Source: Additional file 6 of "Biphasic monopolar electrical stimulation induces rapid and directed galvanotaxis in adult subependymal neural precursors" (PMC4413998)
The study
The authors culture neural precursor cells from the subependymal zone of adult male CD1 mouse brains as neurospheres, plate them in chambers between two electrodes, and film how undifferentiated or differentiated cells behave with charge-balanced biphasic electrical pulses or with none.

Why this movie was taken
It is the differentiated-cell condition. Neurospheres were plated on Matrigel for 72 to 96 hours in 1% fetal bovine serum to differentiate, then imaged during biphasic monopolar (BPMP) stimulation. The printed label gives 3 mA, 500 µs, 400 Hz: each short negative phase is balanced by a positive phase of one-quarter the amplitude and four times the duration. Single panel, greyscale transmitted light; no fluorescent marker is described. Plus (left) and minus (right) mark the electrode sides, minus presumably the cathode. The green dotted vertical lines are overlaid and not explained, probably position references. One image per minute; 1 s of video is 15 min of real time. No clock or scale bar is visible.

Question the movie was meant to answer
How do differentiated cells behave during BPMP stimulation, and do their positions change relative to the electrodes?

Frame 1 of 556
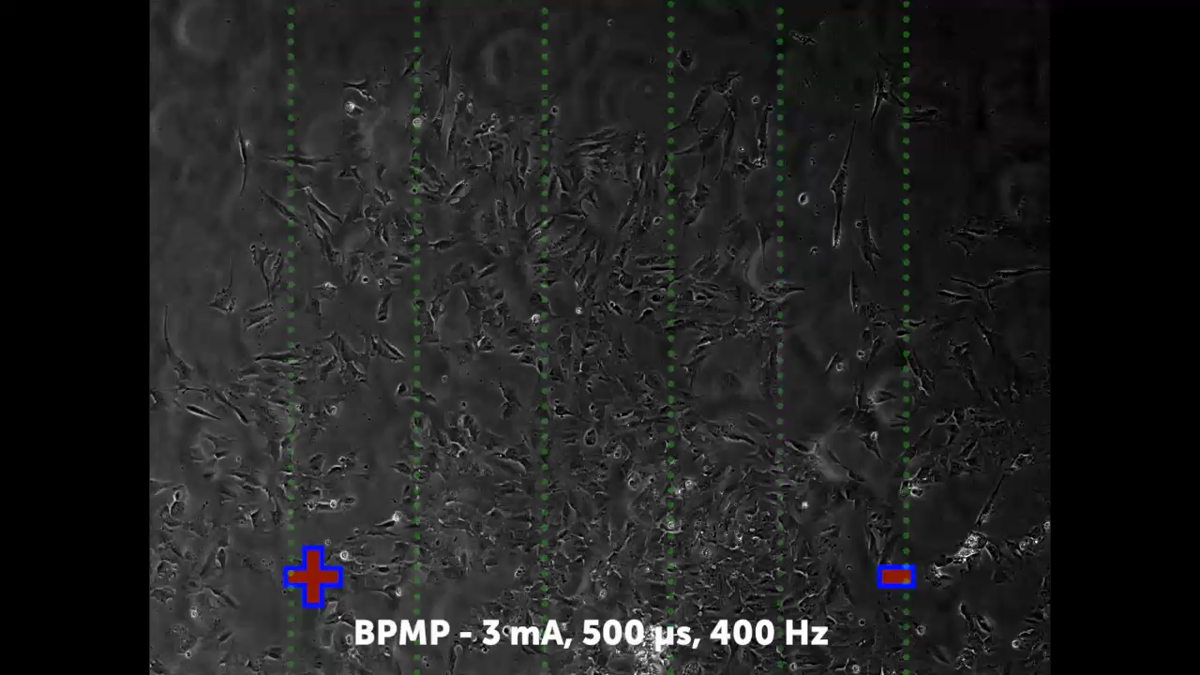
These cells descend from adult mouse subependymal precursors, and after 72 to 96 hours in serum they have largely settled onto the Matrigel as a spread, adherent population. In other work, serum pushes such precursors mainly toward astrocytes, with fewer neurons and oligodendrocytes; without markers, fates here cannot be assigned. Most cells are flat and low in contrast, polygonal where crowded and spindle-shaped with long processes at the sparse margin, which fits broad integrin-based adhesion. Density falls from the crowded lower region to that margin, probably because cells dispersed from a plated neurosphere near the bright cluster at the lower edge. The few rounded, bright cells could be dividing, dying or weakly attached.

Undifferentiated precursors are known to migrate toward a cathode in direct-current fields. Here each pulse delivers no net charge, and at 400 Hz its 500 µs and 2,000 µs phases fill the whole cycle. A directional cue would therefore require cells to respond unequally to the strong, brief phase and the weak, long one, perhaps through voltage-sensitive channels or receptors. The test is whether differentiated cells still do this. Elongated cells point many ways, with no obvious common alignment along the electrode axis; one frame cannot reveal movement, so this is the positional baseline.

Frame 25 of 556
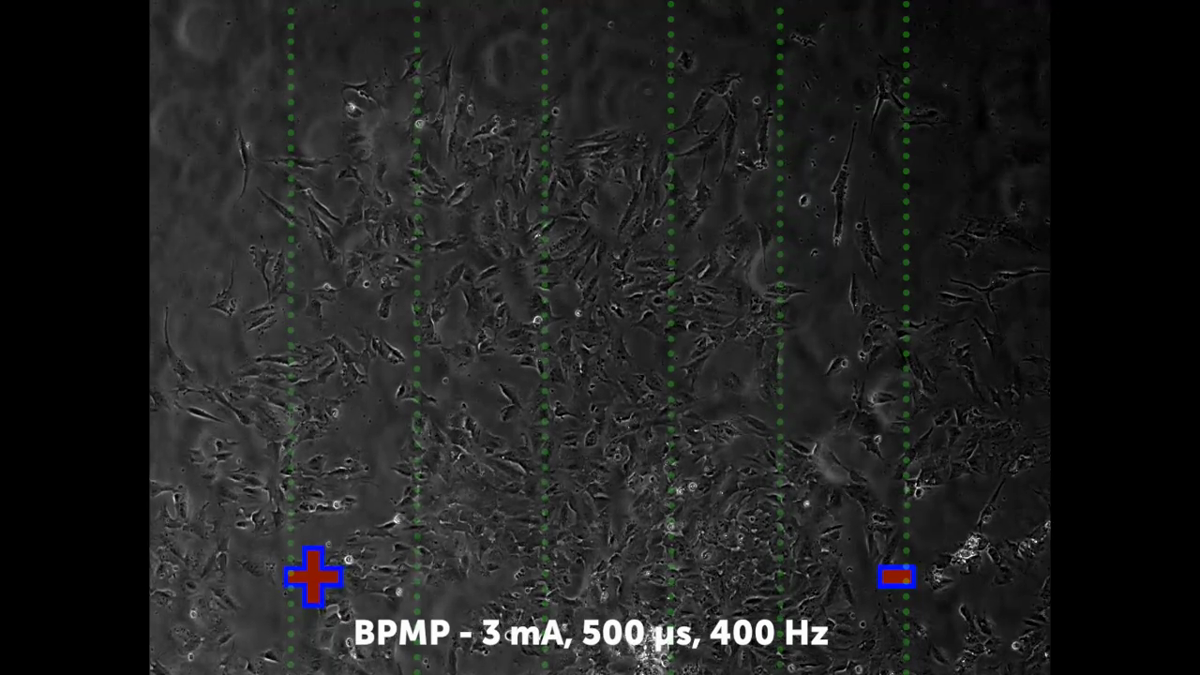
The differentiated cells are holding their places, with no shared shift toward either electrode over these 24 frames (about 24 minutes if each frame is one image). The long spindle cells at the sparse margin keep their positions, orientations and processes. Nearer the minus side, the cells bordering the open gap stay attached around the same bare Matrigel without filling it. Reshaping is nonetheless widespread: outlines change throughout the crowded culture, most in its lower part, while bodies stay on their sites. A small shift shared by cells and debris is probably stage drift.

This fits cells whose adhesions hold the body while their edges keep protruding and withdrawing, so that the cell is active but rarely pulled forward. In direct-current fields, undifferentiated precursors can move tens of micrometres per hour, so even a strong response would give only a modest displacement by now. A slow or delayed response to the pulses therefore remains possible. Several rounded cells also persist as single bright bodies, making them less likely to be in a brief mitosis, though still unidentified.

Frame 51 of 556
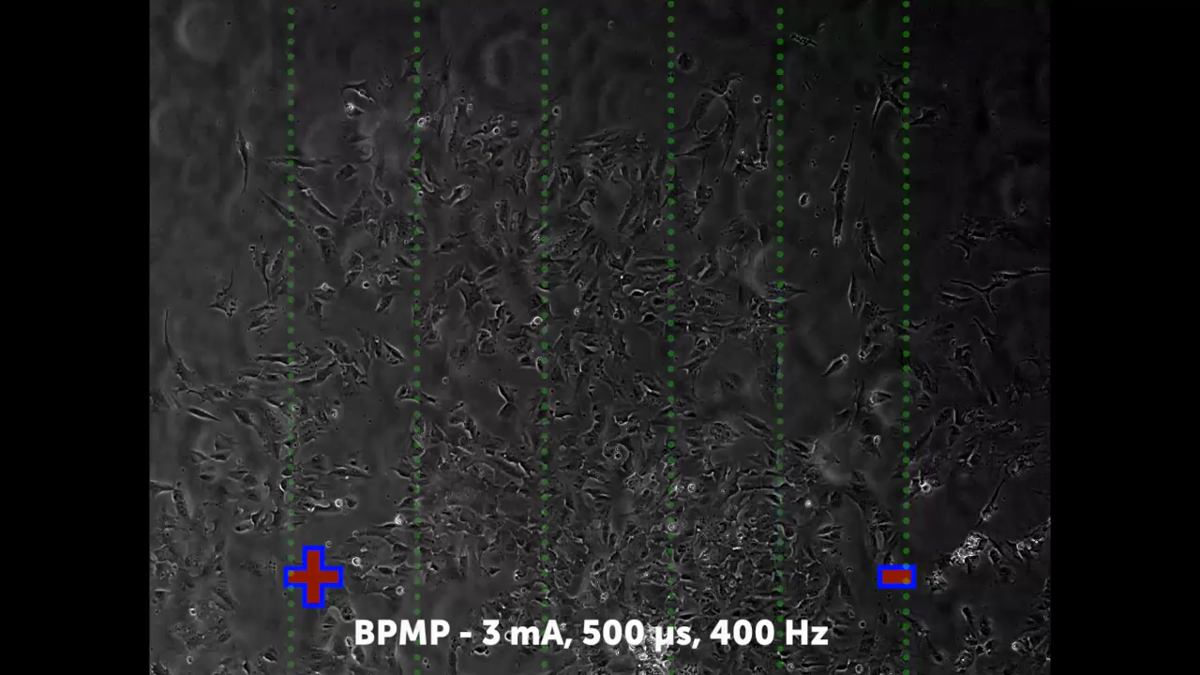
Differentiated cells remain anchored about 50 minutes into the recording, but some are remodelling their edges in place. The long spindle cells at the sparse margin and the branched cells beyond the minus side keep their positions, and the bare Matrigel near that side is still unfilled. In the central population, one elongated cell has become a persistent forked shape without leaving its site. Probably actin-driven protrusion and myosin contraction are redistributing its processes while other adhesions hold the body.

A bright, rounded cell beside the plus marker has edged slightly toward the culture's centre. Its flat neighbours do not follow, so this looks like individual motility or weak attachment rather than a population response to the pulses. Some thin cells look fainter, but a change in focus or contrast could explain that, so it is not evidence of detachment. So far, the pulses produce no visible shared directional migration; without an unstimulated comparison, the local remodelling cannot be attributed to them.

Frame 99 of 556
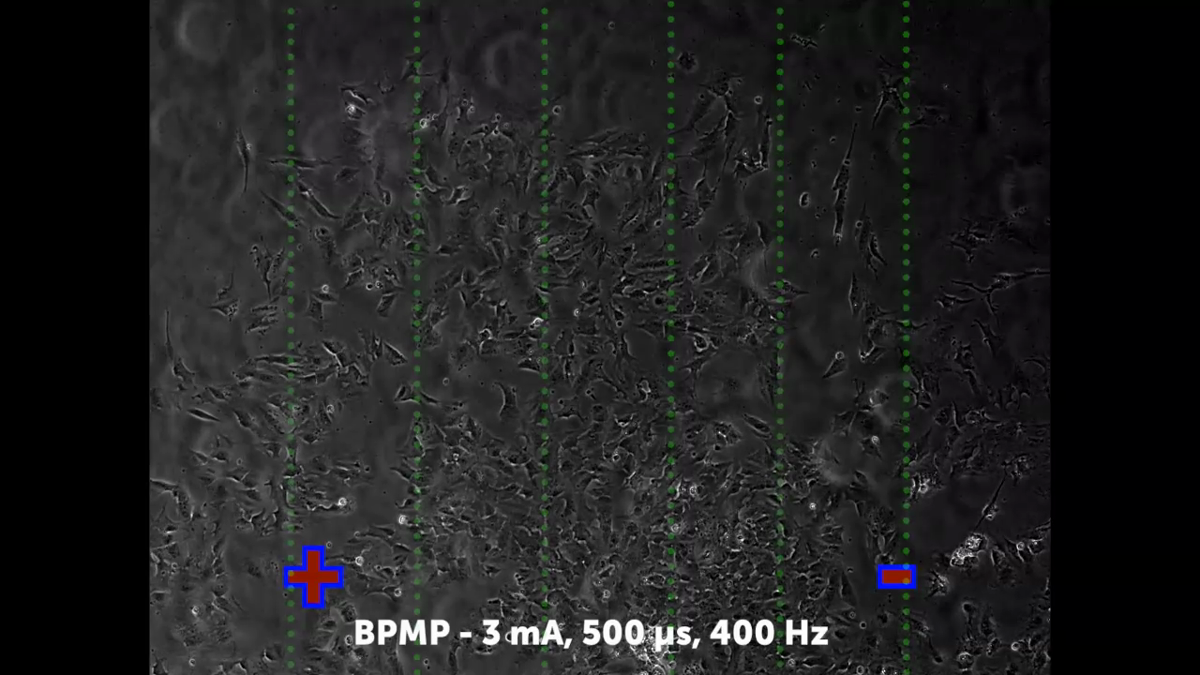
The differentiated cells keep reshaping on their adhesions, still without moving together toward either electrode about 98 minutes in. The forked cell in the central clearing shows this best: its narrow, Y-shaped body broadens partway through the interval into a flatter, concave-edged form, and it stays almost where it was. Probably Arp2/3-driven actin sheets fill the space between its arms while anchored tips hold the edges under tension. Such spreading changes shape without needing a front and rear, so it gives no sign of polarity toward the cathode.

In the crowded culture below it, remodelling is extensive: several long outlines shorten or break up into more branched ones, suggesting that neighbours adjust locally. Meanwhile, the long spindle cells near the minus side stay put and the bare Matrigel there remains open. Several rounded cells near the plus side edge toward the centre by a fraction of a cell diameter, while a small particle in the central clearing hardly moves. Stage drift therefore cannot account for the shift. Individual motility or loose attachment could, and so could pulling by a flat cell, since one of these bodies sits at the end of a flat cell's process.

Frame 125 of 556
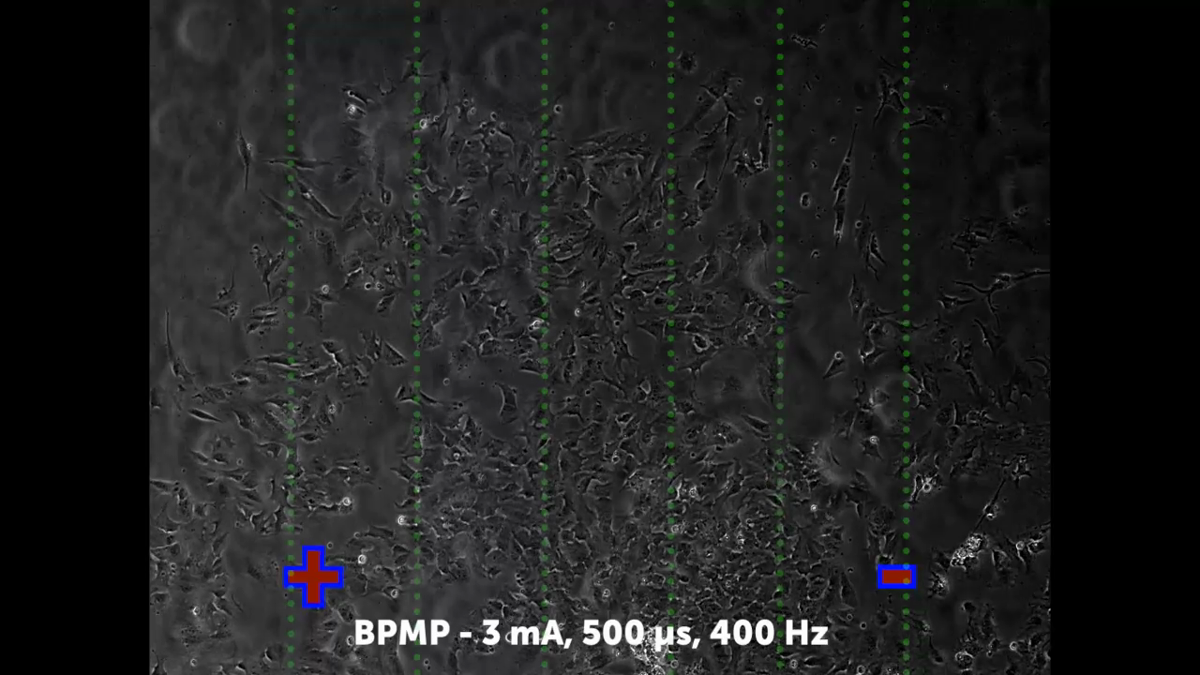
The differentiated cells remain anchored just over two hours into the recording, with no common movement toward either electrode. The cell in the central clearing keeps the flat, concave form it reached earlier: its curved edges fluctuate slightly, but its tips hold their sites. This suggests that its earlier broadening was spreading to a new balance, probably between adhesion at the tips and actomyosin tension along the edges, rather than the first step of migration. The long spindle cells near the minus side are equally stable, and their neighbours have not filled the bare Matrigel.

A couple of rounded cells near the plus marker have edged further toward the centre, by less than a cell diameter, while another rounded cell beside them stays fixed. The body beside the plus marker has now moved inward by rather more than its own diameter since the start. Such differences between neighbours fit individual motility, loose attachment or pulling by a flat cell's process. With flat cells stationary, it is still not a population response to the pulses.

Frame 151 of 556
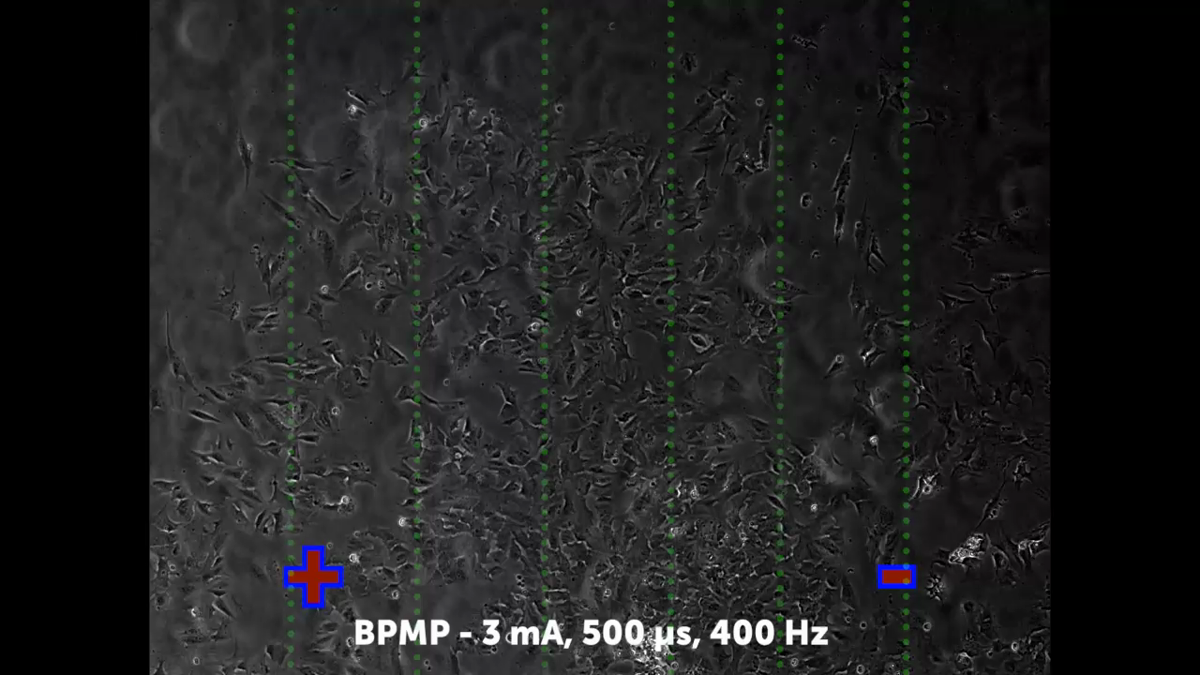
The differentiated population is still anchored at about two and a half hours. The long spindle cells near the minus side hold their places, and the bare Matrigel beside them remains open. The cell in the central clearing has drawn back from its broad, concave form into a narrower body with distinct arms, almost on the same site. Probably actomyosin tension has pulled in the thin edges between its adhesive tips, so the balance I inferred earlier was temporary: this cell alternates between spreading and retracting without advancing.

One rounded cell near the plus marker has gradually moved back toward the plus side by roughly its own width, reversing its earlier shift, while another just below it barely moves. That reversal under unchanged labelled stimulation argues against a steady pull toward the presumed cathode, and fits wandering of a loosely attached cell or passive displacement. Neither behaviour shows the population responding directionally to the pulses.

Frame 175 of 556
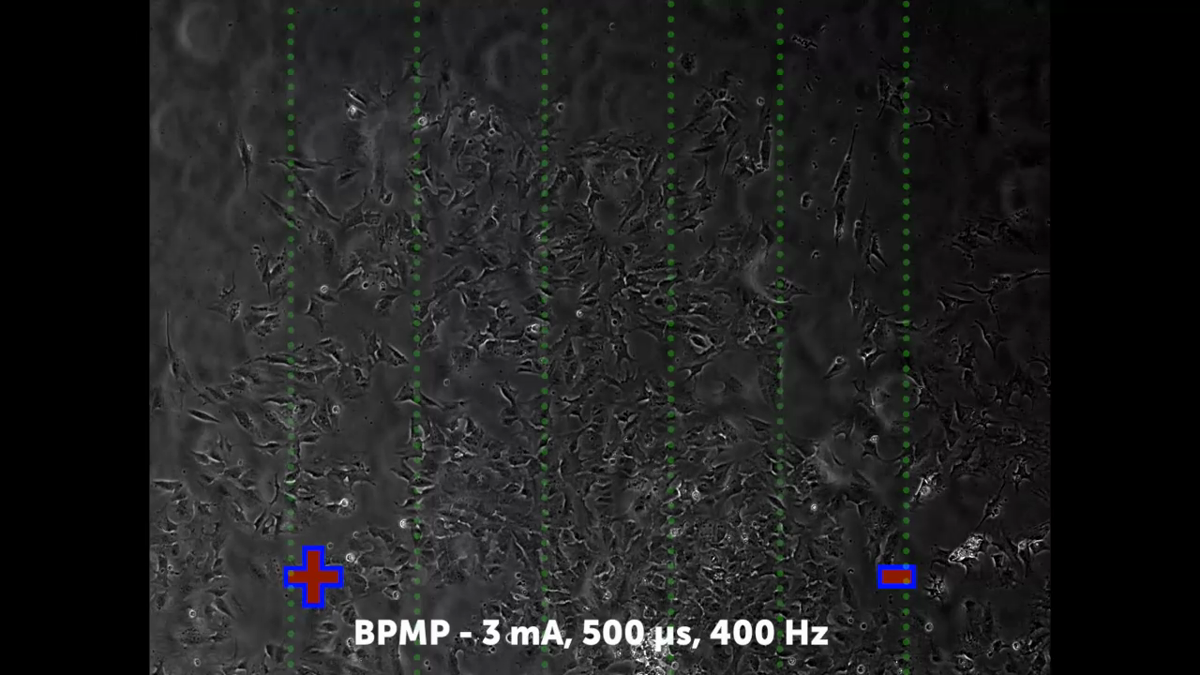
The differentiated cells remain anchored at just under three hours, and the cell in the central clearing is still contracting in place. Its body thins progressively over the interval, from a form with distinct arms to a slender, slanted spindle, while its centre shifts by only a small fraction of its length. Probably some side adhesions have let go and actomyosin has drawn those arms in, leaving tension mainly between two opposite ends. An elongated body could precede migration, but this cell has not advanced along its new axis, so the shape alone is not evidence of polarity toward the presumed cathode.

Elsewhere, small outline changes in the crowded culture have no common direction. The long spindle cells near the minus side keep their sites, the bare Matrigel there remains open, and the rounded cells near the plus marker barely move. Local contractility therefore continues without shared directional migration during the labelled pulses; whether the pulses influence it cannot be told here.

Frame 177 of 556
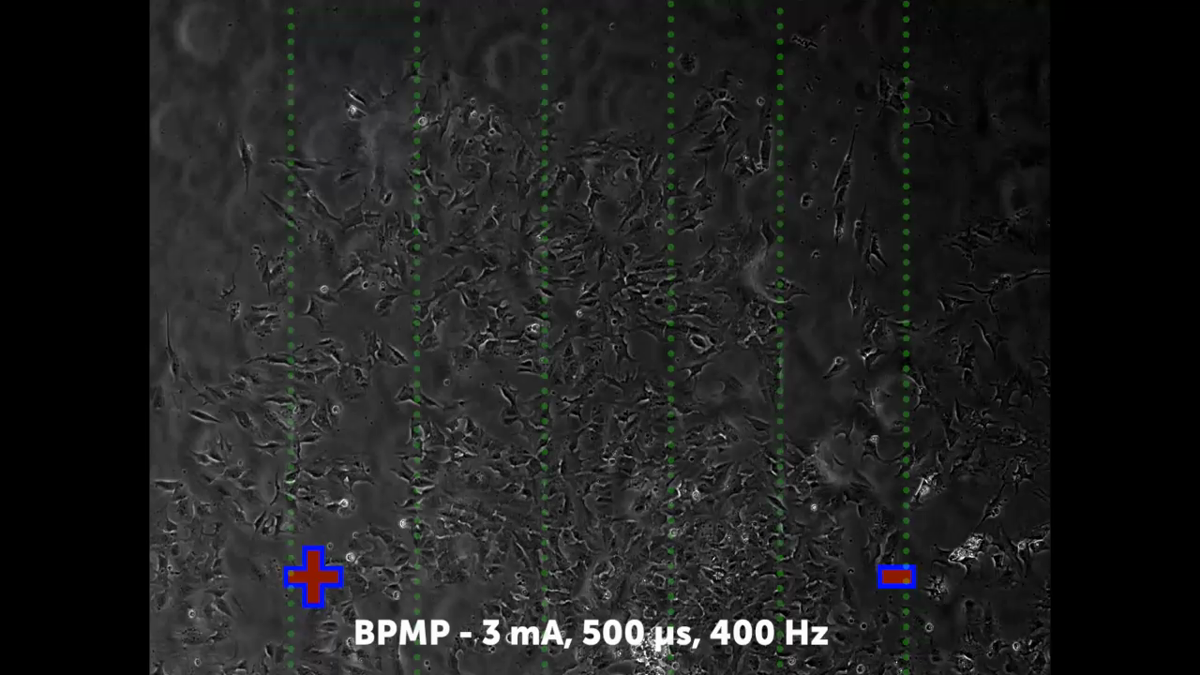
The differentiated cells did not visibly move or reshape over these two frames, about two minutes if each frame is one image. On the plus side, the spindle cells at the sparse margin, the star-shaped cells bordering the clearings and the small rounded cells among them all keep their sites and outlines. The slender cell in the central clearing also stays as it was. A slight change in fine texture across the crowded culture has no matching movement of cell bodies or processes, so it should not be read as membrane ruffling.

This is what slow remodelling should look like at this timescale: the shape changes seen earlier built up over tens of minutes, probably because adhesions must turn over before actomyosin can draw an arm in. The interval is too short to test for directional migration, so it neither strengthens nor weakens the case that these cells ignore the electrode axis.

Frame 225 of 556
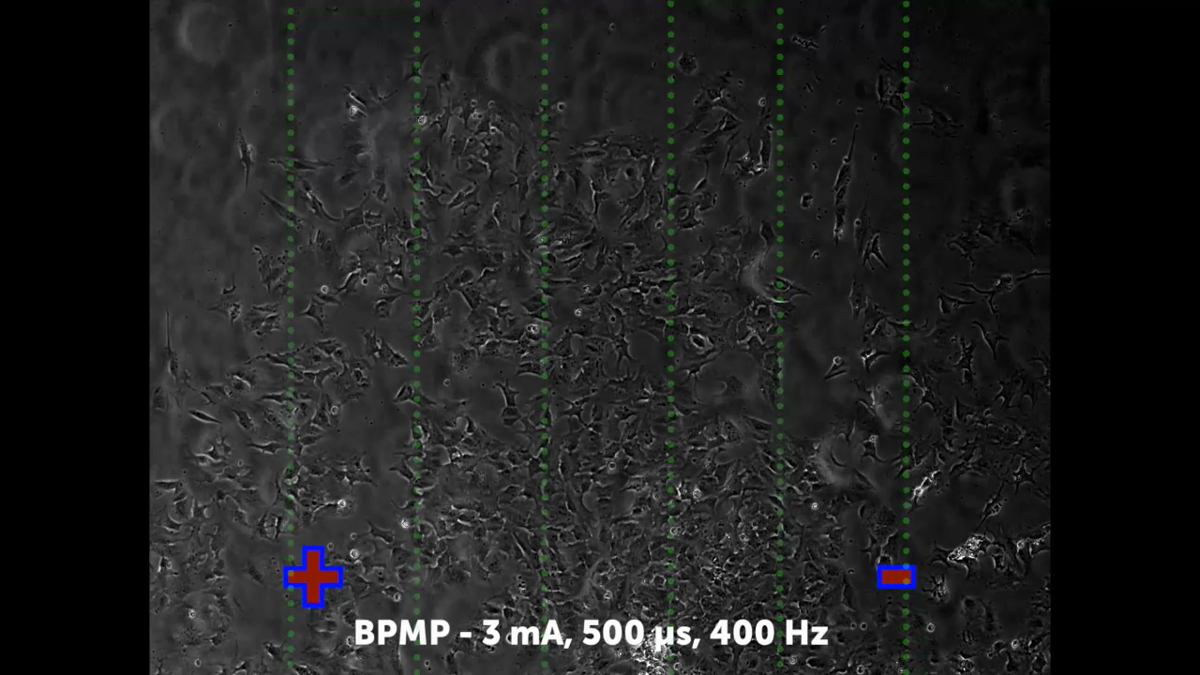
The differentiated cells remain anchored at about 3 hours 45 minutes while many draw in their outlines. In the upper culture, several broad or straight cells acquire slim arms with concave edges around newly open, rounded spaces, the first clear star shapes there. Probably lamellae retract between points that stay adhered, so a cell becomes branched without moving. The cell in the central clearing has meanwhile begun to spread again: its slender spindle gradually regains broader, forked ends on either side of a narrow waist, mostly during the first half of the interval. Both ends widening, rather than one leading, supports cycling between contraction and spreading over the earlier possibility that elongation prepared it to migrate.

Nearer the minus side, an isolated cell in the open Matrigel broadens from a slim form into a roughly triangular one without travelling toward the electrode. The margin spindles and the rounded cells near the plus marker barely shift. These cells can therefore still protrude and retract, but so far this has not become directed displacement during the labelled pulses.

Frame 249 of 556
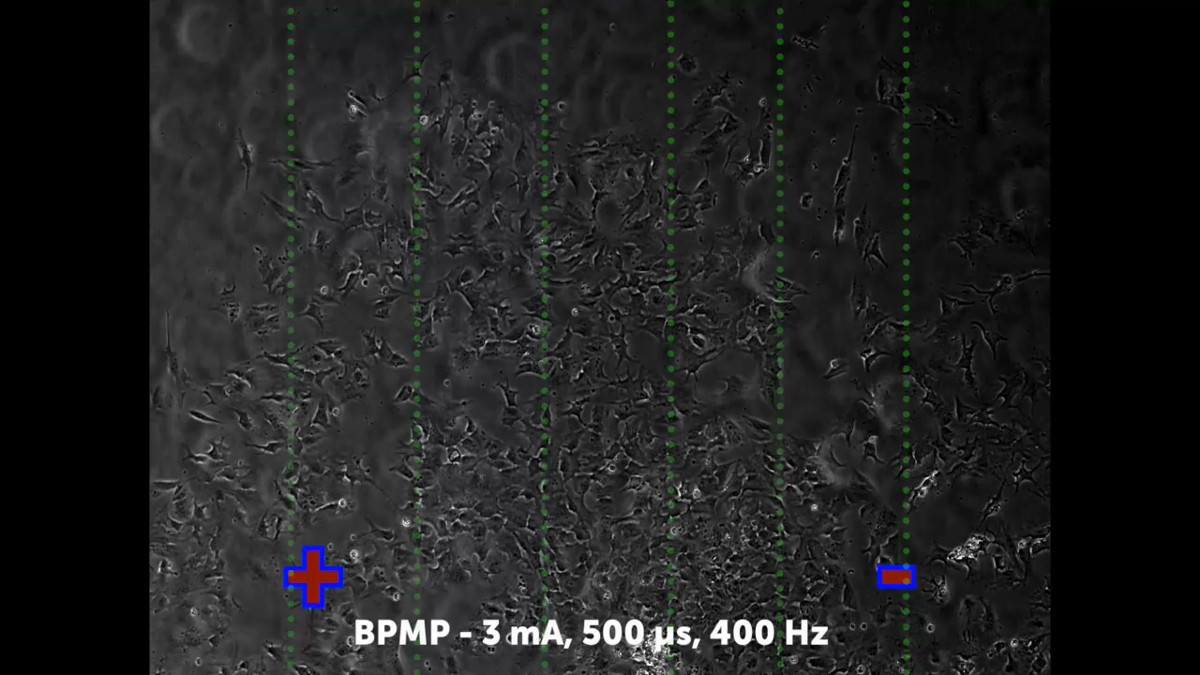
The differentiated cells remain anchored at just over four hours, with only local edge remodelling and no common displacement toward either electrode. The cell in the central clearing keeps its forked ends and narrow waist, with only small fluctuations around one site, so its re-spreading has paused. Probably its end adhesions are holding against tension along the body, though its earlier cycles suggest that this balance is temporary.

Nearer the minus side, the isolated cell that had become triangular now looks flatter and more irregular in outline, while staying in nearly the same place. It has probably withdrawn or redistributed part of its edge, so its broadening was not the start of a sustained advance; dim contrast there leaves the exact outline uncertain. The margin spindles hold their sites, and the rounded cells near the plus marker barely move. Protrusion still does not become directed travel during the labelled pulses, although a slow drift could escape an interval of about 24 minutes.

